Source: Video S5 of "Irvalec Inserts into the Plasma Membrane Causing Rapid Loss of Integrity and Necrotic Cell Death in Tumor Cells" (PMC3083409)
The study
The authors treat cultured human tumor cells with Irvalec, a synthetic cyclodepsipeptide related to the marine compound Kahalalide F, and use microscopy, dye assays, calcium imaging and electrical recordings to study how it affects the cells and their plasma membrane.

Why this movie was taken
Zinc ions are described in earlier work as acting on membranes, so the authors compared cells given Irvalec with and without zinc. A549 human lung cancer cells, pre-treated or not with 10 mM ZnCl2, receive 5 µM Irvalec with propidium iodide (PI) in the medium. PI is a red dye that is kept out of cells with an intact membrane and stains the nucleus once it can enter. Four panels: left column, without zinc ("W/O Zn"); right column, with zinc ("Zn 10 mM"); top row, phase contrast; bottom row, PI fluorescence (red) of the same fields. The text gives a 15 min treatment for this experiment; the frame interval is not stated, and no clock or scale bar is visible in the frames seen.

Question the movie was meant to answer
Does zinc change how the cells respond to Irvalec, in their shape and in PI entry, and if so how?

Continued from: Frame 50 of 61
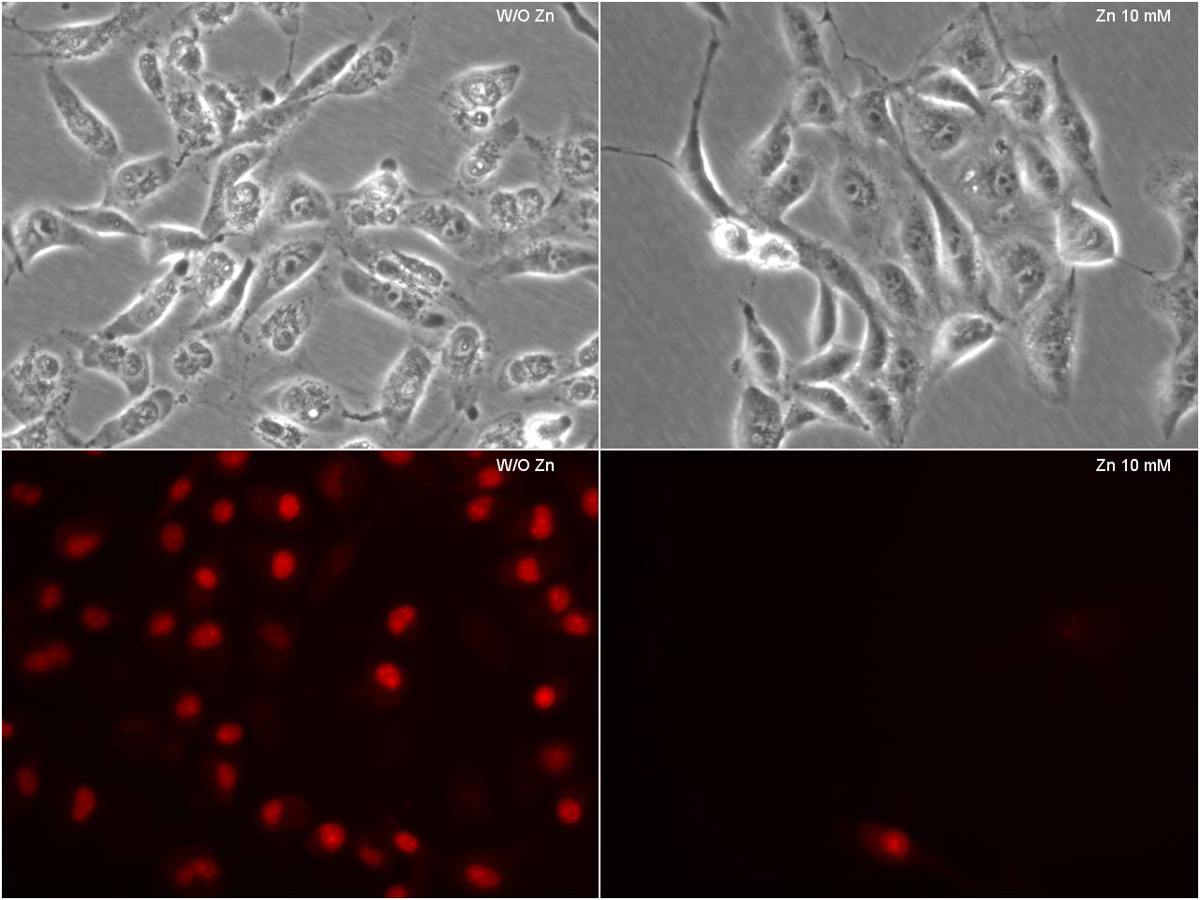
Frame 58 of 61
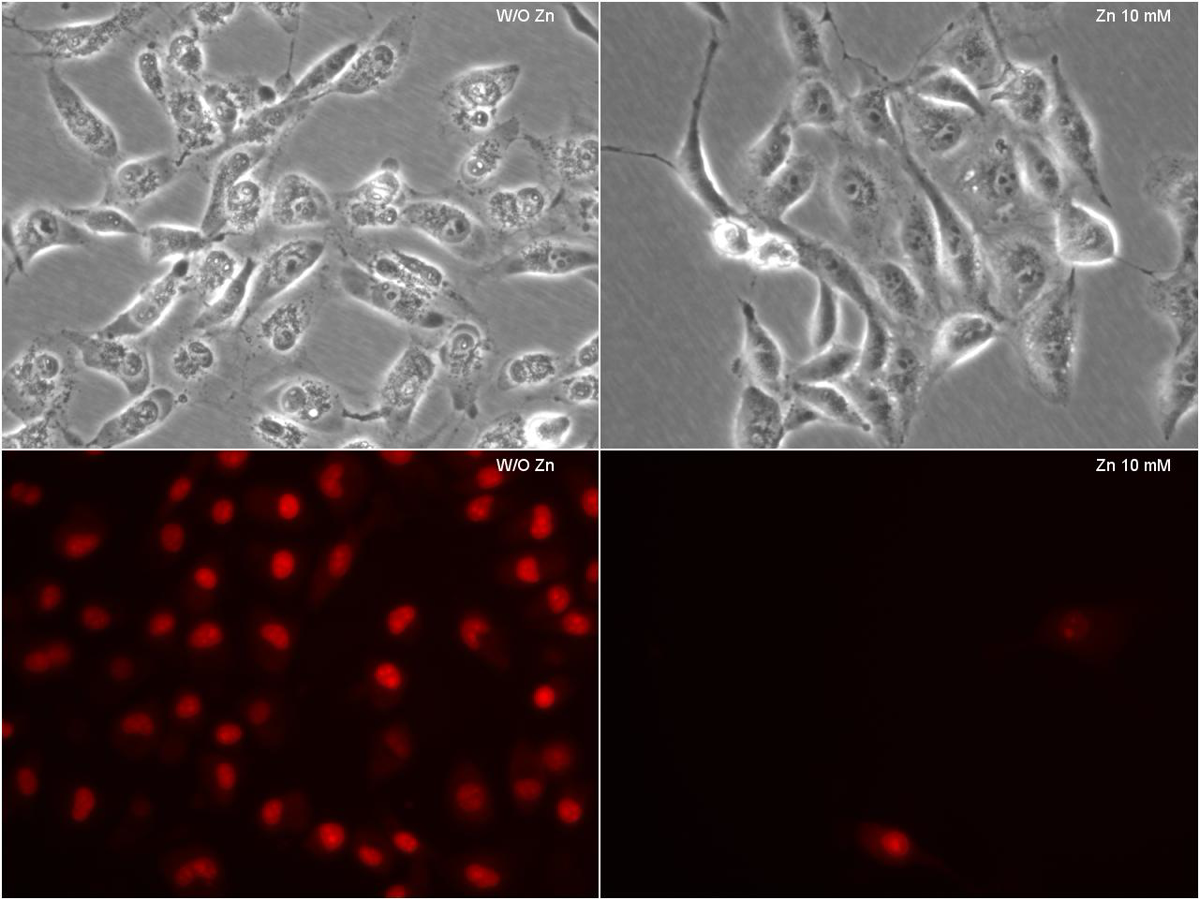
Without zinc, Irvalec has now breached most of the A549 cells, and a second cluster of late cells fails together. Clearly PI-positive nuclei rise from roughly 43 to about 52, as the cells that were hazy fill in and a few that excluded the dye begin to stain. These late nuclei take roughly five to eleven frames to go from a fifth to four-fifths of their final brightness, against two or three in the first cells breached. This strengthens the suggestion that late responders leak through fewer or smaller lesions. Less free peptide late on could contribute, and so could a change in the unstated frame interval.

Cells in this arm also draw in thin margins, leaving more compact, sharply outlined bodies that remain attached, consistent with continuing cortical failure.

With zinc, most of the island keeps its shape and no third cell clearly leaks. The second leaky cell roughly doubles in nuclear brightness over the interval, at about the pace of the slower late cells without zinc. For this cell, then, zinc may have delayed the breach without clearly slowing influx afterwards; the first leaky cell, which filled far more slowly than its unprotected contemporaries, points to slower influx. Two cells cannot settle it.

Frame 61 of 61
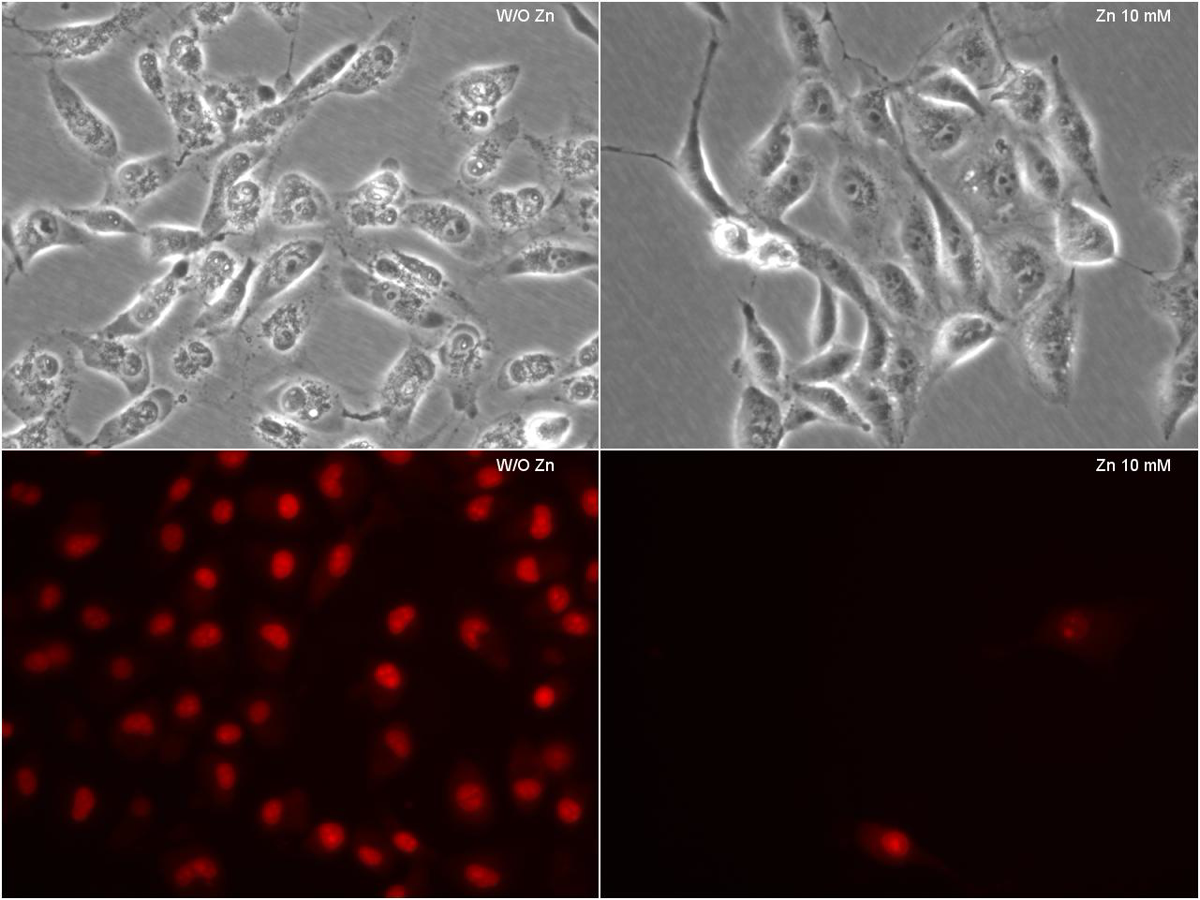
Without zinc, Irvalec's effect is nearing completion: most A549 cells have already lost their PI barrier, about 54 nuclei now being stained, and the last few intervals mainly fill stragglers. One cell that carried a diffuse haze concentrates PI into a distinct nucleus within three frames, and several dim nuclei brighten, while most stained nuclei have plateaued. Cell shapes barely change: the cells remain granular and compact but attached, so membrane failure has not led to detachment or wholesale bursting here.

With zinc, most of the island stays spread. The first leaky cell has almost levelled off, but the second is still gaining PI, and no third clearly appears. Zinc therefore strongly limits both PI entry and collapse over this movie, though not in every cell. One cell without zinc also stays dim, so slow or small leaks are not unique to zinc. Zinc could act by hindering peptide binding, stabilizing the membrane or blocking pores; these images cannot separate those, nor show whether protection lasts.

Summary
A549 cells depend on an intact plasma membrane to maintain ion gradients, volume and spread shape, and PI reaches their nuclei only when that barrier fails. Times are frame numbers because the interval is unstated and the moment of Irvalec addition is not visible.

Without zinc, no attached cell shows clear PI entry at frame 2. By frame 10 seven nuclei are stained, one of them an object already positive at frame 2, while most cells remain spread. After a pause at eleven to twelve nuclei, a burst from about frame 22 gives about 19 at frame 26 and 28 at frame 34. Recruitment then continues: about 38 at frame 42, 43 at frame 50, 52 at frame 58 and 54 at frame 61. PI often appears first as a cytoplasmic haze, then concentrates in the nucleus, as expected for dye entering and binding DNA. Cells become granular, bleb and retract but stay attached, probably because ion leakage and osmotic stress disrupt the cortex.

With zinc, most cells stay spread. One leaks from about frame 10, with a stained nucleus by frame 18, and a second from about frame 42, still brightening at the end.

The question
Yes: zinc strongly reduces both PI entry and shape change. At frame 34, about 28 nuclei are stained without zinc against one with it; at frame 61, about 54 against two. The phase-contrast texture of the field also changes about four times less with zinc. Frames 50 and 61 show the matching contrast in shape: granular, retracted cells without zinc, a largely preserved island with it.

The movie answers clearly whether zinc protects in these fields, but only partly how. It cannot separate blocked peptide binding, membrane stabilization and pore blockade, nor prevention from long delay. There is one field per arm, cell arrangement differs, and no zinc-only or Irvalec-free control is shown.

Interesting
1. Unprotected cells fail at very different times, and the later they fail the more slowly they fill: nuclear PI takes two or three frames to rise in the first cells and roughly five to eleven in the last. Late cells may carry fewer or smaller lesions. In HCT-116 cells, Irvalec binding depends on membrane glycosylceramides [PMC4608773], so uneven lipid content could be one cause; repair, or peptide used up by other cells, could be others. Confidence in the trend is good if frames are evenly spaced, and low for the cause. Labelled Irvalec with single-cell PI traces, and blocked calcium-dependent repair, would test this.

2. Leaky cells keep compact bodies, prominent nuclei and attachment to frame 61. Lesions may pass ions and small dyes while sparing much of the cell's structure. The persistence is clear; lesion size is a guess. Graded dextrans, osmotic protectants and release of a large cytosolic enzyme would test it.

3. With zinc, a few cells at the island's edge become more compact and bright-rimmed from about frame 18 onward, and one carries a small dark knob by frame 50. They may have ion leaks too small for PI, or respond to zinc itself or simply move. Confidence is low, since phase cells and PI nuclei do not align securely. Calcium or voltage imaging with a zinc-only control would distinguish these.

